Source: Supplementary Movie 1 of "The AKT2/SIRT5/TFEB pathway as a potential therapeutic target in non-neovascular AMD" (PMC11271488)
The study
The authors study how the kinase AKT2 relates to lysosomes and autophagy in retinal pigment epithelium (RPE), using mice, human stem cell-derived RPE and the human RPE line ARPE19. Part of the work asks what becomes of autophagosomes in cells with normal or raised AKT2.

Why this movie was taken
It is the control, an ARPE19 cell without AKT2 overexpression; a companion movie shows AKT2-overexpressing cells. Cells were infected with an adenovirus carrying GFP-RFP-LC3; LC3 labels autophagosomes, and the caption describes the signal as GFP-LC3 puncta. It is shown in greyscale, in one panel. Imaging is by TIRF (100x objective), which lights up only a thin layer next to the coverslip, so the signal comes from at or near the lower cell surface. Cells were in serum-free medium to induce starvation. The printed clock runs from 0:00:00 to 2:00:02 (about 2 h) over 121 frames, about 1 min apart. Scale bar 10 µm.

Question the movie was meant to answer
Does the number of LC3 puncta at the cell surface change, or not, over time in starved control cells?

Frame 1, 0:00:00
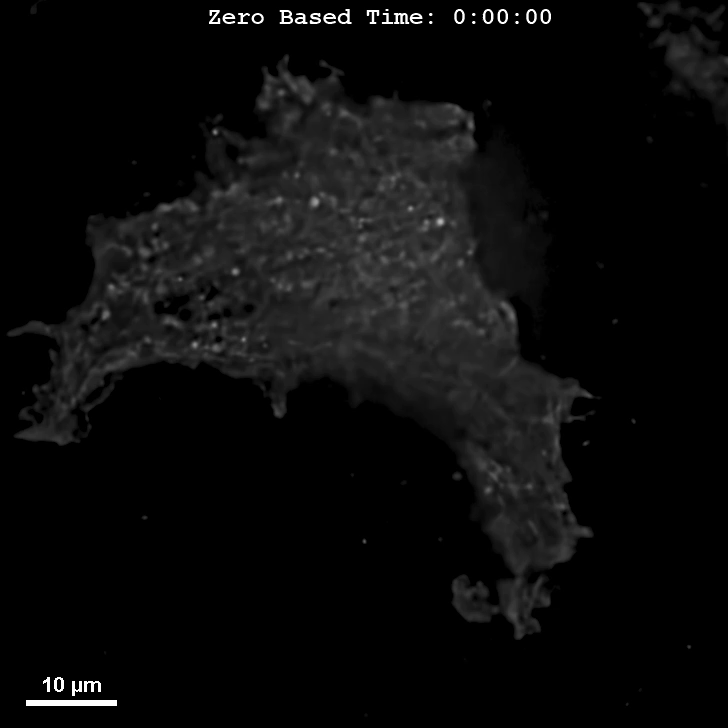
This ARPE19 cell is spread flat on the coverslip and carries tagged LC3, which reports autophagy through where it sits. Unconjugated LC3 is soluble. When serum and nutrient signals fall, mTORC1 activity normally drops, ULK1 is released, and the ATG machinery attaches LC3 to phosphatidylethanolamine on growing autophagosome membranes, turning diffuse signal into puncta. Autophagosomes then usually fuse with lysosomes, where acid quenches GFP and LC3 on the inner membrane is degraded. Because TIRF reaches only the basal layer, the puncta number here is a balance: autophagosomes forming or arriving near the lower membrane, against those lost to lysosomes, moving deeper or, possibly, fusing with the plasma membrane. The movie asks whether that balance shifts over two hours of starvation with AKT2 not raised.

At the start, much of the LC3 is still diffuse, a haze that outlines the cell body, its two arms and its ragged, protrusive edges. Against it sit many small, faint puncta and a few bright ones, so some autophagosomes are probably already present, from basal autophagy or early starvation; faint specks could also be uneven cytoplasm or membrane. Near the base of one arm, round compartments exclude LC3, probably vacuoles or enlarged endolysosomes, with puncta clustered beside them. One frame cannot reveal flux.

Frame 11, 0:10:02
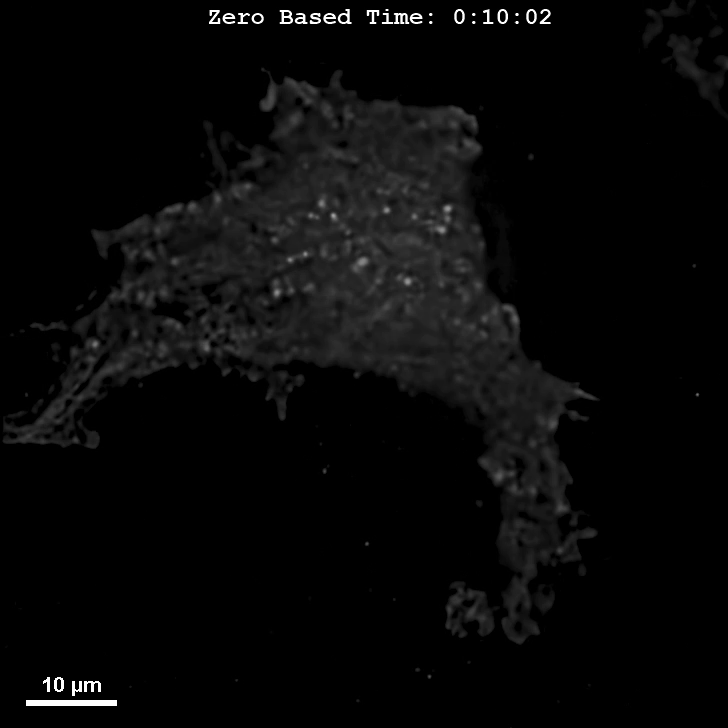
The cell now holds more bright LC3 puncta at its lower surface. About five in the first minutes become roughly ten within three to five minutes, then hover near that level, whereas the total including fainter specks stays near 25. So the early change is mainly existing specks becoming brighter, probably as phagophores gather LC3 or autophagosomes settle closer to the membrane, with some new ones possible; in other mammalian cells an autophagosome takes several minutes to build. Positions shift from minute to minute, though a cluster persists near the straight side of the cell, so the population is mobile and individuals cannot be followed safely. The diffuse LC3 pool remains.

The largest dark compartment at the base of one arm stays in place throughout, about 2 to 3 µm across, while its smaller neighbours blur into a lacy mesh and clear again. It could be a vacuole or a spot where the membrane stays off the coverslip. The foot of that arm spreads by a few micrometres. By 0:10 the other arm looks perforated, but the haze beyond the straight side almost vanishes in the same minute, so a thinner imaged layer probably accounts for much of that.

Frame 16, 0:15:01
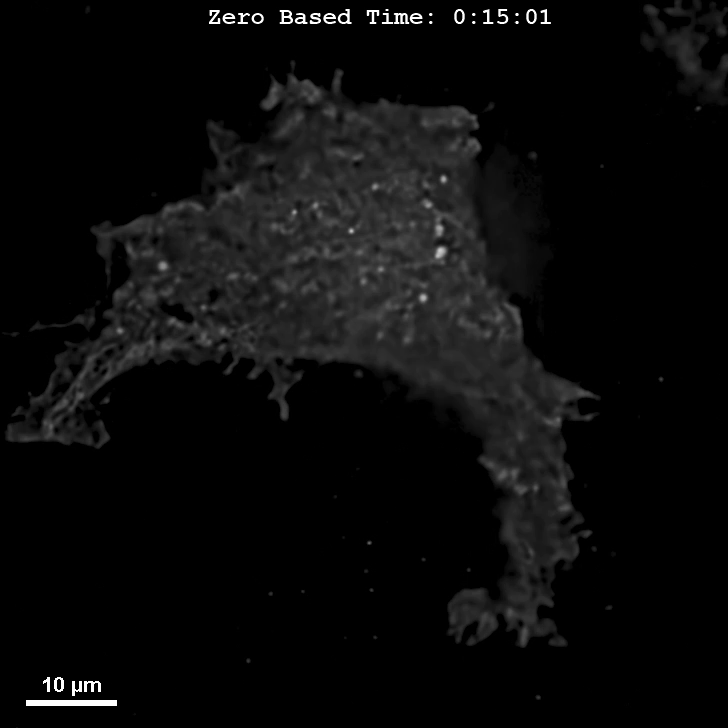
The LC3 puncta are redistributing rather than building up. The basal layer still holds roughly a dozen bright ones, slightly more around 0:12 to 0:13 and fewer across the cell's centre by 0:15, a difference close to the minute-to-minute flicker. So arrival and loss look nearly balanced. By 0:14 to 0:15 several of the brightest lie in a short row near the straight side, two of them large or touching. Autophagosomes commonly travel along microtubules and meet lysosomes or each other, so this may be clustering or early fusion; at this resolution, neighbours lying close together would look the same. Their persistent GFP would suggest they are not yet strongly acidified, if this is indeed the GFP signal.

The perforated arm is continuous again by 0:11, in the same minute that the haze beyond the straight side returns. The arm therefore did not retract; either its membrane settled back or the imaged layer became deeper, and the joint change favours depth. The haze is probably cell material lying above the basal layer.

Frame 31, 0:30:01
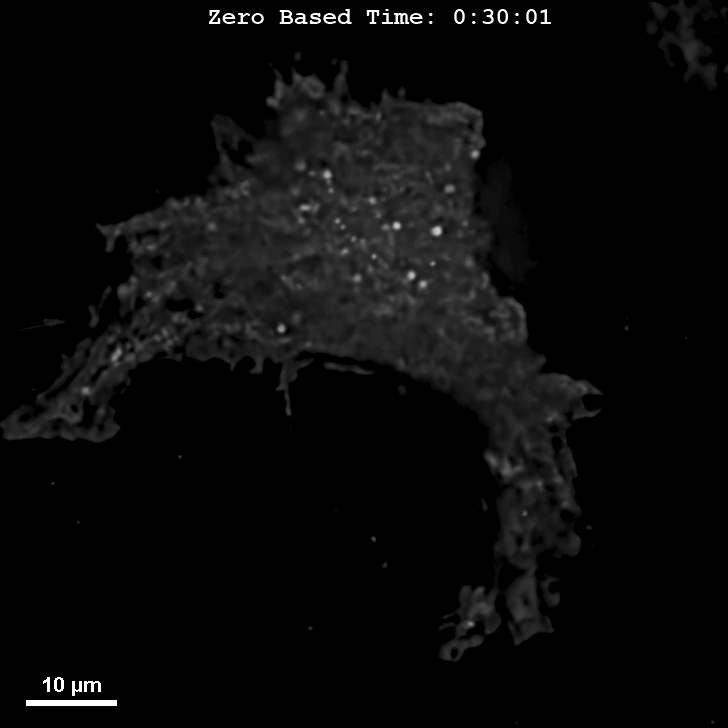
The starved cell keeps a changing set of LC3 puncta at its lower surface, with at most a modest net gain. Bright puncta double to about twenty at 0:18, are back to about ten by 0:20 to 0:22, and number about fourteen by 0:30, when larger, round ones are mixed with many fine specks across the central body. Swings within two minutes are too fast for synthesis and degradation alone. At 0:18 the whole cell also looks brightest and least perforated, so a deeper imaged layer or closer contact probably adds to that surge, alongside autophagosomes moving into the basal layer. The larger puncta, near 1 µm, fit mature autophagosomes; the specks could be early phagophores or small vesicles.

The row near the straight side has broken up, which favours transient clustering over stable fusion. A tight group remains there until 0:28. One bright punctum holds its place in it from 0:25 and stands alone at 0:30; for its neighbours, merging, separation or departure would all look alike.

The lower arm is now gapped near its tip, probably as adhesions loosen or membrane lifts.

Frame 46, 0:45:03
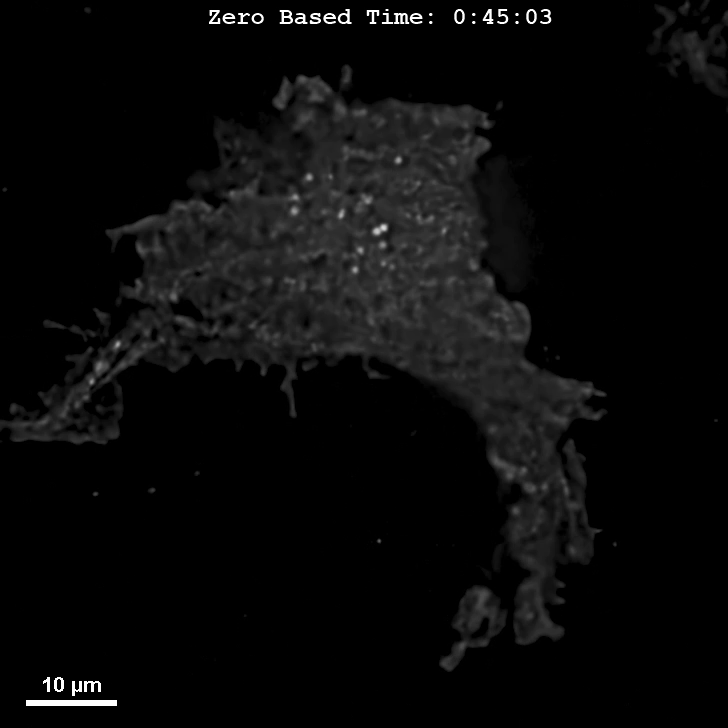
The starved cell is still replacing LC3 puncta at its lower surface without building them up. The number rises and falls around roughly a dozen bright ones: fewer at 0:32, more by 0:39 to 0:40, only about eight at 0:41, and about a dozen at 0:45. That looks like arrival balanced by loss, though lost puncta could be acidified, degraded or simply moved deeper.

The bright punctum near the straight side holds its place within about 1 µm until 0:36, as if tethered or docked, then dims and shifts outward by 0:38. Others follow along that side at 0:39 to 0:40, but by 0:45 the brightest puncta lie in the central body, including a close pair. This shift probably reflects transport along microtubules, although turnover could also produce it.

The cell's attachments keep remodelling. The left arm draws into narrow strands, while a strip separates along the lower arm's outer edge, probably as adhesions loosen between retained contacts.

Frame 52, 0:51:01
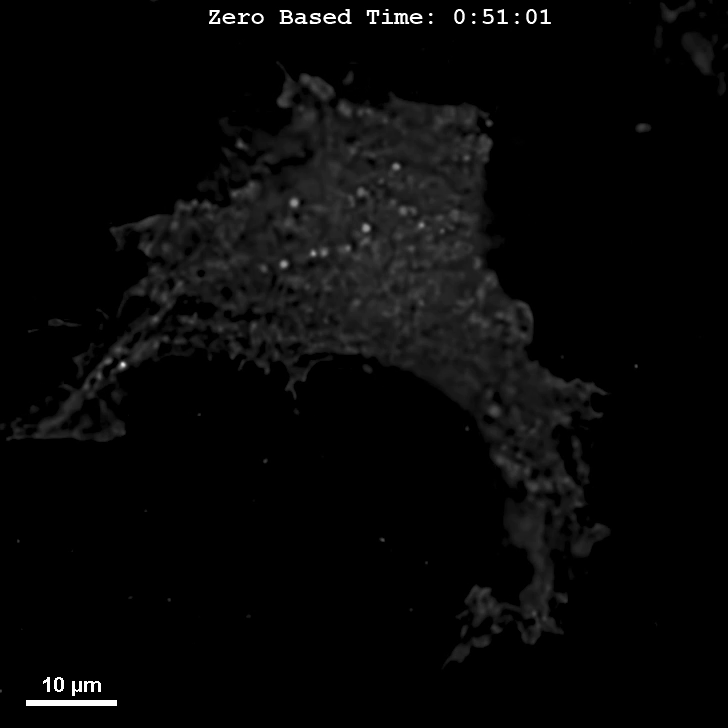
The starved cell still cycles LC3 puncta through its basal layer with no lasting gain. Bright ones hold near a dozen until 0:49, but dimmer ones appear beside them at 0:47, bringing the visible total from about fifteen to about twenty-five, before both fall back to about ten by 0:51. This surge is probably not a burst of autophagosome formation: the haze beyond the straight side is faint at 0:46, stronger at 0:47 and gone by 0:51, so sampling depth or cell contact probably sets part of the count, above all for the dimmer puncta.

The close pair of puncta stays side by side until about 0:47 without visibly merging, then separates or turns over, which again favours temporary contact over stable fusion. By 0:51 several puncta lie in a loose line across the central body, perhaps along a microtubule. In the left arm, a bright punctum holds position from 0:47, probably tethered or confined in that narrow process.

The upper-left margin breaks into a lacy fringe at 0:51, the minute the haze vanishes, so a shallower imaged layer explains it better than loosening adhesions.

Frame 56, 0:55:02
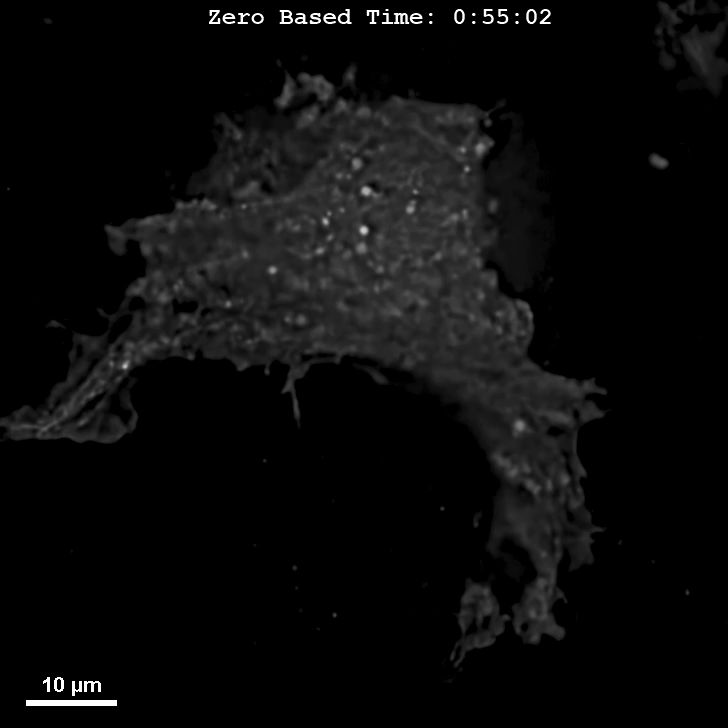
The starved cell gathers its LC3 puncta toward the middle of its lower surface without clearly gaining bright ones. The loose line of 0:51 shortens over 0:52 to 0:53, is a tight stack by 0:54, and at 0:55 is replaced by a few large puncta amid fine specks. This rapid regrouping fits transport along the cytoskeleton better than new synthesis, although turnover could mimic it. Neighbours touch and then reappear apart, so stable fusion is not evident. The left-arm punctum still holds its place, supporting tethering or confinement, and a punctum in the upper central body brightens almost in place.

Beyond the straight side, the haze widens steadily from 0:52 to 0:55, back to the extent it had at 0:47. Bright puncta stay near ten as it does so, while the total including dimmer ones roughly doubles. That fits a deepening imaged layer, which reveals faint puncta without much changing the bright count. The perforated left side of the body and its arm become continuous over the same minutes, so this too is probably depth as much as membrane settling back. The thin process on the concave margin, there from the start, looks like a stably attached filopodium or retraction fibre.

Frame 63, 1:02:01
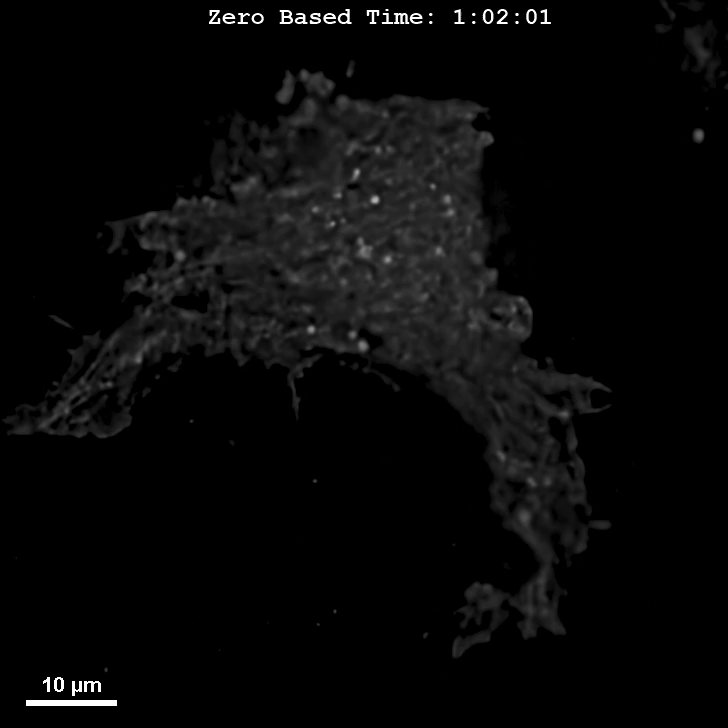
The starved cell briefly concentrates LC3 puncta in its central body, then disperses them, still without lasting gain. Bright puncta are about six at 0:56, reach about twenty by 1:00 and return to roughly a dozen by 1:02. Several gather around a larger, dimmer LC3-positive body that stays near the same place from about 0:57. It could be an amphisome or autolysosome receiving autophagosomes, but by 1:02 it is a fainter, irregular patch, so a loose clump is equally possible and fusion remains unproven. Through all of this the upper-central punctum stays within about 1 µm, so one autophagosome, or one site, outlasts the surge around it. A few puncta also collect near the concave margin by 1:02, probably by transport, while the left-arm punctum has left or faded by 1:00, so its tethering was temporary.

The haze beyond the straight side fades at 0:56, returns strongly with the surge at 1:00 and is almost gone at 1:02, as the arms look more fibrous and perforated. Shifts in imaging depth probably explain much of the haze and lacy texture, and perhaps part of the puncta surge. The concave-margin process persists, consistent with a stable attachment.

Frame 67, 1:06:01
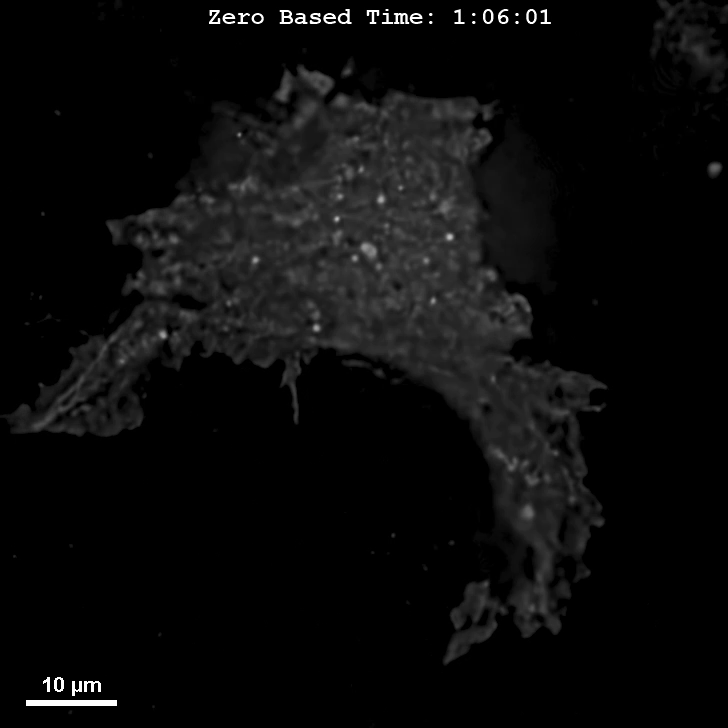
The starved cell holds its LC3 puncta at roughly a dozen bright ones, and several now stay put long enough to follow. The one in the upper central body has been almost in place since 0:55, one beside the concave margin remains for four minutes, and another near the straight side is settled from 1:03, consistent with tethering or docking. A larger neighbour at the concave margin is bright at 1:03 but gone by 1:04, so it moved deeper, lost its GFP to acidification or, less certainly, fused with the plasma membrane.

The large LC3-positive body becomes compact and oval, nearly 2 µm long, and persists with small puncta coming and going around it. That makes one lasting organelle, perhaps an amphisome, likelier than a loose clump, although fusion is still not shown. Its persistent signal, if GFP, suggests incomplete acidification. A second round body, about 1.5 µm wide, is plain near the middle of the lower arm by 1:03 and stays there.

The haze beyond the straight side returns from 1:04. Bright puncta hardly change with it, but the total including dimmer ones doubles, so imaging depth sets the faint count more than the bright one.

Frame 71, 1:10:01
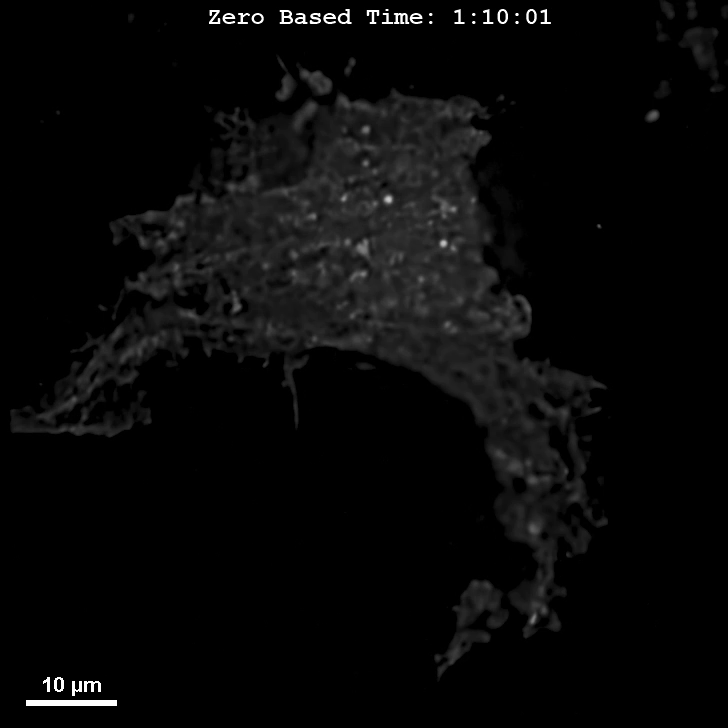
The starved cell keeps turning over bright LC3 puncta in its basal layer, between about seven and a dozen, while two hold on, so residence time differs between them. The upper-central punctum has now stayed nearly in place for about fifteen minutes and the one near the straight side for about seven, strengthening the case for tethering or docking. Their lasting signal, if GFP, suggests little acidification. The concave-margin punctum dims and is gone by 1:09. Another, in the lower central body, is brightest at 1:07 and then dimmer at nearly the same place, so fading need not mean loss; partial quenching or a small move deeper would both do this.

The large LC3-positive body persists but changes from oval to elongated, round and then angular, so it is probably a pliable organelle or a tight cluster. A second, dimmer patch near the straight side also persists, with small puncta appearing around it at 1:08 to 1:10, perhaps another site of exchange. In the lower arm the round body holds its place.

By 1:10 fine specks are conspicuous, the haze has nearly gone and the arms look lacy again, so a shallower imaged layer explains part of the dimming.

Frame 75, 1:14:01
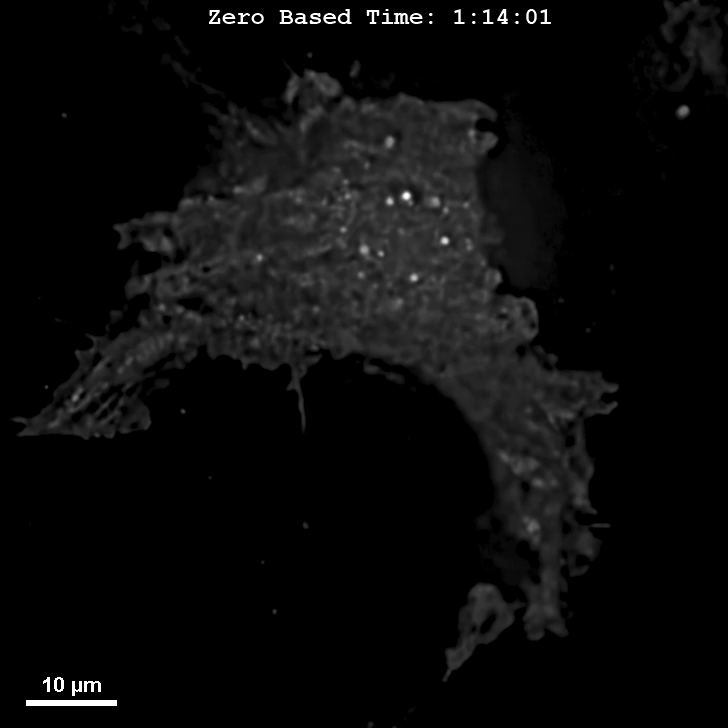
The starved cell regains some bright LC3 puncta at its lower surface, about sixteen at 1:12 and about ten at 1:13 to 1:14, while a few long-lived ones hold on. The one near the straight side has stayed almost in place for about ten minutes. The upper-central punctum, some nineteen minutes old, moves about 2 µm or more toward the straight side between 1:08 and 1:12 and then holds again, so it is not rigidly anchored. The lower-central punctum of 1:07 regains brightness by 1:11 and stays, dimming briefly at 1:13. From 1:12 another sits about 2 µm from the upper-central punctum without merging. This looks like confinement near the basal membrane with occasional shifts, and continued signal, if GFP, argues against strong acidification.

The large LC3-positive body goes from elongated to a compact doublet at 1:13, then to a smaller round punctum beside a separate speck. That shifts the balance back toward a cluster coming apart, although fission of one organelle would look similar. The patch near the straight side becomes more compact instead from about 1:11, perhaps as its contents gather.

The haze returns at 1:12, vanishes at 1:13 and returns at 1:14, so imaging depth probably contributes to the flicker, but the stable puncta persist throughout.

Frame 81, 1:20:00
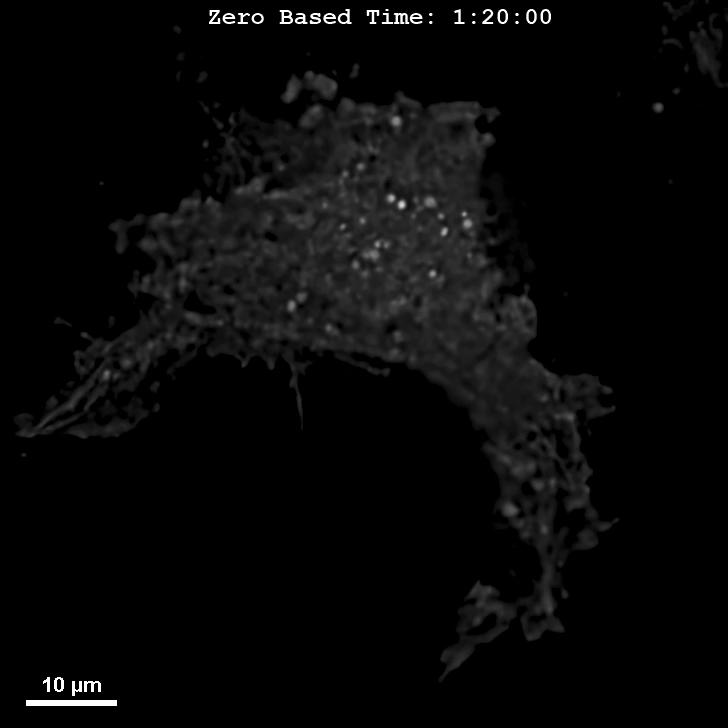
The starved cell brings more LC3 puncta to its lower surface, then dims back, so there is still no clear lasting gain. From 1:15 small puncta collect beside the upper-central pair, and roughly twenty are bright at 1:18 to 1:19. About fifteen remain bright at 1:20, with dimmer ones toward the concave margin. The haze halves by 1:17 to 1:18 while bright puncta increase, so depth explains this rise poorly and arrival or clustering fits better; its near loss at 1:20 may contribute to the fall.

The upper-central punctum has persisted for about 25 minutes, now wandering over a micrometre or so, and its neighbour draws to within about 1.2 µm without merging. Another settles near the straight side from 1:15, again suggesting tethering. The lower-central punctum cannot be followed securely after 1:16. The former large body becomes an irregular group of small puncta by 1:20, strengthening the cluster interpretation. Dark spots beside some puncta could be lysosomes or vacuoles excluding LC3, but image processing could also produce them.

In the lower arm the round LC3-positive body, stationary until 1:15, sets off toward the cell body and covers nearly 3 µm by 1:20. Sustained travel in one direction suggests motor transport with many pauses, or carriage by inward actin flow.

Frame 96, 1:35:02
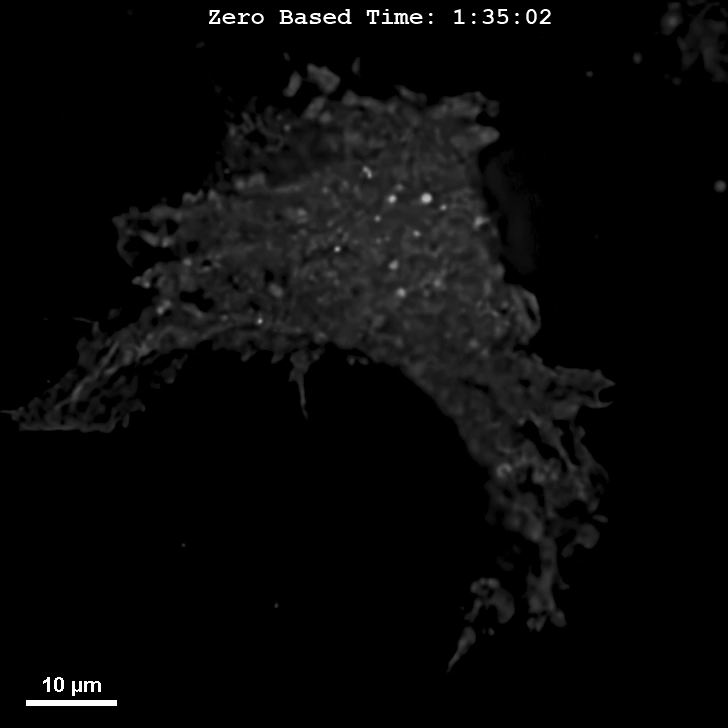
The starved cell again loses bright LC3 puncta after a peak, with no lasting gain: about twenty at 1:22 to 1:23, about eleven by 1:28, a partial recovery at 1:32 and roughly ten at 1:35. The dimmer group toward the concave margin is mostly gone by 1:28. The haze comes and goes, but is alike at 1:23 and 1:28 while bright puncta halve, so depth explains this fall poorly; turnover or transport out of the basal layer is likelier.

A few puncta outlast the rest. About 4 µm toward the straight side from the upper-central pair, the compact patch present since about 1:11 brightens by 1:24 and holds its place to 1:35, probably gathering LC3 or settling closer to the membrane while tethered. Its sustained signal, if GFP, argues against strong acidification. The pair closes to about 0.7 µm by 1:25, yet at 1:28 two puncta lie nearly 2 µm apart and both are dimmer, so close contact did not lead to stable fusion; a second approach at 1:31 to 1:33 also ends with two.

The round body in the lower arm continues toward the cell body, about 4.5 µm from 1:20 to 1:35, fastest before 1:24 at roughly half a micrometre per minute. It looks hollow at 1:35, when it meets a row of spots that stays put. The arm's tip looks detached by 1:35, probably because the connecting membrane lifted.

